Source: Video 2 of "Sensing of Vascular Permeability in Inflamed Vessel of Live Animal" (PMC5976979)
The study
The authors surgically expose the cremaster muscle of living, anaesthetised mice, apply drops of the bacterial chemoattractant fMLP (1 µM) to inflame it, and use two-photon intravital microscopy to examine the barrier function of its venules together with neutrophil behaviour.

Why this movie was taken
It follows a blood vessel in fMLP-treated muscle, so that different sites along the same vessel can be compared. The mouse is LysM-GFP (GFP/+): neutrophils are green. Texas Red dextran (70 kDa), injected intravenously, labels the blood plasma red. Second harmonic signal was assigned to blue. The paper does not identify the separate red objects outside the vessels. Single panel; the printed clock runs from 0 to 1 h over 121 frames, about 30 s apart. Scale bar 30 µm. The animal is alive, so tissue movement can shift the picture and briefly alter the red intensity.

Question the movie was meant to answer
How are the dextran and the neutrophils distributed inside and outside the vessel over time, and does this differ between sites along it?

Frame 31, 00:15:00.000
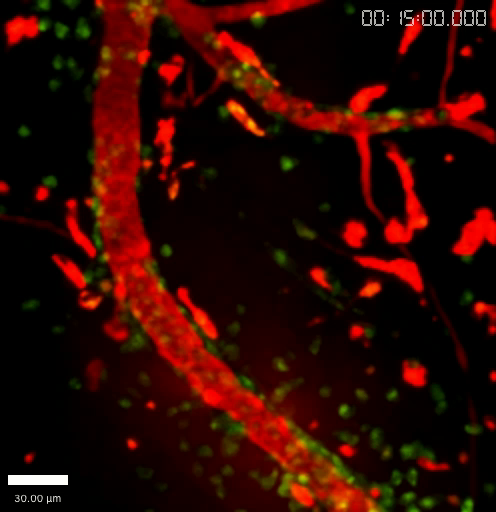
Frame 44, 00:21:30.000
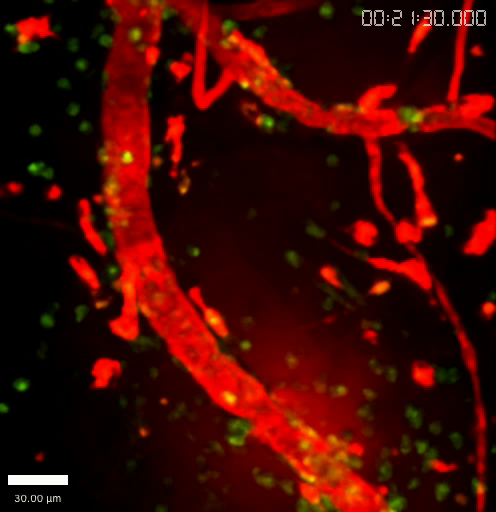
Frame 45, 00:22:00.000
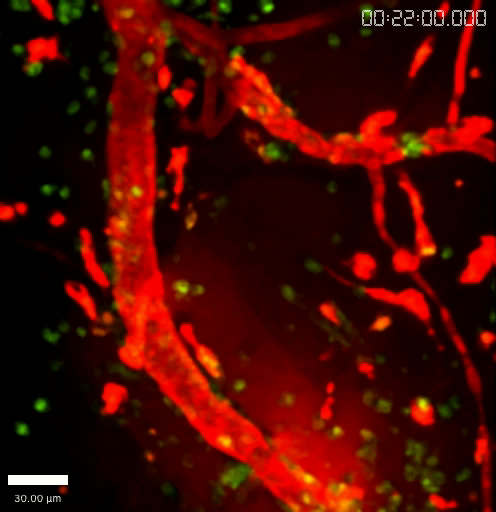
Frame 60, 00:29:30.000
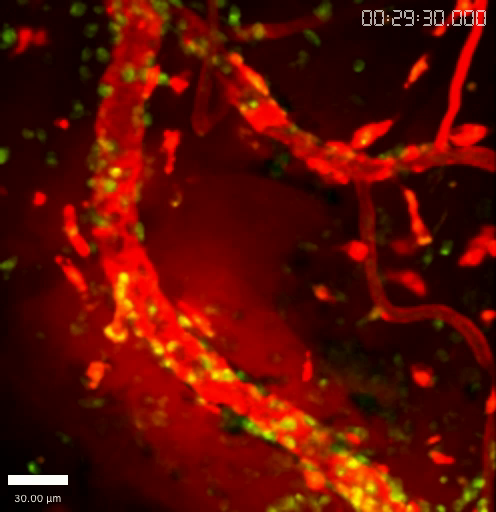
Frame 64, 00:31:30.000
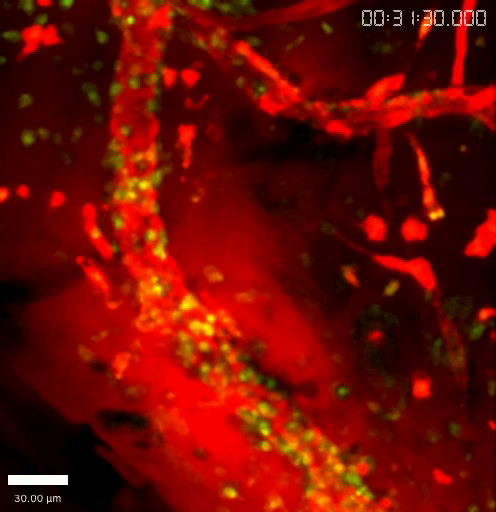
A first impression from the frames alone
Leak comes first, neutrophil re-accumulation follows, then a much larger leak. Seen: the first strong focal plume (21:30 to 22:00) comes when GFP over the lower venule is near its lowest. From 24:30 neutrophils line this stretch again, spreading later to the upper segment, and the much larger two-sided leak follows at 28:00 to 31:30. Known: leak and leukocyte exit can be regulated separately, and local leak can alter chemokine gradients and flow. Inference: the early leak may help recruit or retain a second wave, which then favours larger leak, so the leak would have two phases. The depth shift from about 24:30 could expose more wall cells and produce part of this order.

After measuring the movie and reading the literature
Leak burst, neutrophil return, then flooding leak
In one inflamed mouse vein, dye burst out while few neutrophils were visible on the wall, a new group of neutrophils appeared about three minutes later, and a much larger leak followed after about four more minutes, but nothing shows that one step caused the next.

What cannot be tested comes first: cause needs full-depth counts, flow speed and neutrophil blockade in several vessels. This is one vessel, once.

The order the first reader described is real there. Following the venule and straightening every frame, I find the lower stretch starts crowded and then empties: GFP falls from 65 to about 16 by 17-22 min, detected cells from 26 to about 11. Neutrophils elsewhere keep their number or increase, so this is not simply bleaching or focus. However, cells just outside the vessel dim by half and stay dim, so part of the fall may be optical. Adherent neutrophils leaving the lumen about 10 min after fMLP is a known course.

Leak begins during this fall: a faint haze from about 7 min, level by 17 min. On top comes a one-sided pulse, 9.5 SD above a short baseline at 21:30. It starts one frame before the tissue jumps by 28 pixels. At 24:30 bright cells appear in one 30-s step, the largest GFP step of the movie, while static structures match at 0.98. That is not refocusing. It may be arrival and adhesion, or slowed flow making passing cells visible. From 28:00 dextran floods both sides.

The causal story stays open. Against the early leak recruiting the cells: the first arrivals lie in the middle and outer half, not on the wall that leaked, and the two tissue jumps coincide with the two leaks. For neutrophils helping the second leak: cells lead at onset in 18 of 20 vessel windows, although in only 7 of 20 at half-rise. Against that: an equal or larger early load came with almost no haze. In Video 1 a burst also follows a local fall in neutrophil coverage and a slight gradual rise follows it, but no larger leak comes, and on its opposite wall neutrophils come first. The full sequence is repeated in 0 of 1.

The paper reports two successive leaks at one site, the second larger, only at 44-60 min. It gives no neutrophil time course and suggests delayed leak after adhesion. Leak and leukocyte exit are known to be separable, raised leak did not change total infiltration in this tissue, and neutrophil-dependent late leak to a formyl-peptide-receptor agonist is known.

I conclude that this is one clear example of leak and neutrophil adhesion on overlapping courses, with independence favoured, not shown (about 47%), a neutrophil contribution to the second leak next (about 23%), and the full loop unlikely (about 11-12%).

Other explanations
1. First reader's loop: early leak recruits or retains wave 2, which drives the larger leak. About 12%. For: time order, same stretch, slight coverage rise after the Video 1 burst. Against: one vessel, first arrivals not on the plume wall, upper vessel refills without a pulse, no larger leak later in Video 1; PMC7190919 found leak did not change total infiltration.
2. Wave 2 promotes leak 2, with leak 1 incidental. About 23%. For: cells lead in 18 of 20 windows at onset and by 3-5.5 min in the lower stretch at half-rise; neutrophil-dependent late leak to a formyl-peptide-receptor agonist is known. Against: equal early load without leak; lead in only 7 of 20 windows at half-rise.
3. Shared disturbance: contraction, a new drop of fMLP or buffer, or flow change (slowed flow makes blood-borne cells visible). About 12%. For: jumps at frames 44-45 and 60-61 accompany both leaks; cells appear in 30 s as tissue settles. Against: pulse 1 starts one frame before the jump; no re-dosing described. Flow cannot be measured at 30 s per frame.
4. Focus or depth change makes the order. About 6%. For: new capillaries come into view, outside cells near the vessel dim by half. Against: cell number outside held or rose, static match 0.98 at frames 49-50, pulse starts before the jump. It may deepen the dip.

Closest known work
Nearest: PMC5976979 (source, opened): repeated leak at one site, second larger; differs in time window and has no neutrophil dip or return. What is left as new is only the timed order pulse - refilling - larger leak at 21:30-31:30 in one vessel.
PMC12579809 (opened): review; leak and leukocyte exit are separable in time and place, leak can peak earlier. Same principle; no leak-cells-leak sequence in the passages read.
PMC7190919 (opened): LysM-EGFP cremaster; more leak does not change total infiltration but promotes reverse migration. Against rival 1.
PMC7267069 (opened): cremaster, formyl-peptide-receptor agonist; leak significant from 35 min, late part depends on neutrophil Bam32, mild endothelial part near 15 min. Similar early/late split, but a population average with adhesion counted only at 0 and 60 min.
PMC2365375 (opened): after fMLP 80-90% of adherent cells leave the lumen, about 10 min each. Explains the dip; no leak in the passages read.
PMC10407253 (opened): a first neutrophil wave raises adhesion of a second, in vitro; not leak-driven in the passages read.
PMC12882969 (opened): review; my search terms found no biphasic description.
PMC2670654 and PMC1858452: tried, not available; known only through the review.

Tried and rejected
Gain, bleaching or depth as the whole cause of dip and return: rejected from cell numbers off the vessel and static-region matching; a partial share is not rejected. The 44-45 jump as source of the plume: rejected, the rise starts at frames 43-44. Cells returning first on the plume wall: not found. 'No lag in the upper vessel': my earlier claim, withdrawn; it holds at half-rise but not at 25% of rise. 'No dip in Video 1': withdrawn; coverage does fall before the burst. Lumen texture as a flow readout: no clear change at frames 49-50. Leak 2 fully set by saturation: no, 0.3-3% of late pixels at 250 or above. Causal cross-correlation: not pursued, a single sequence.

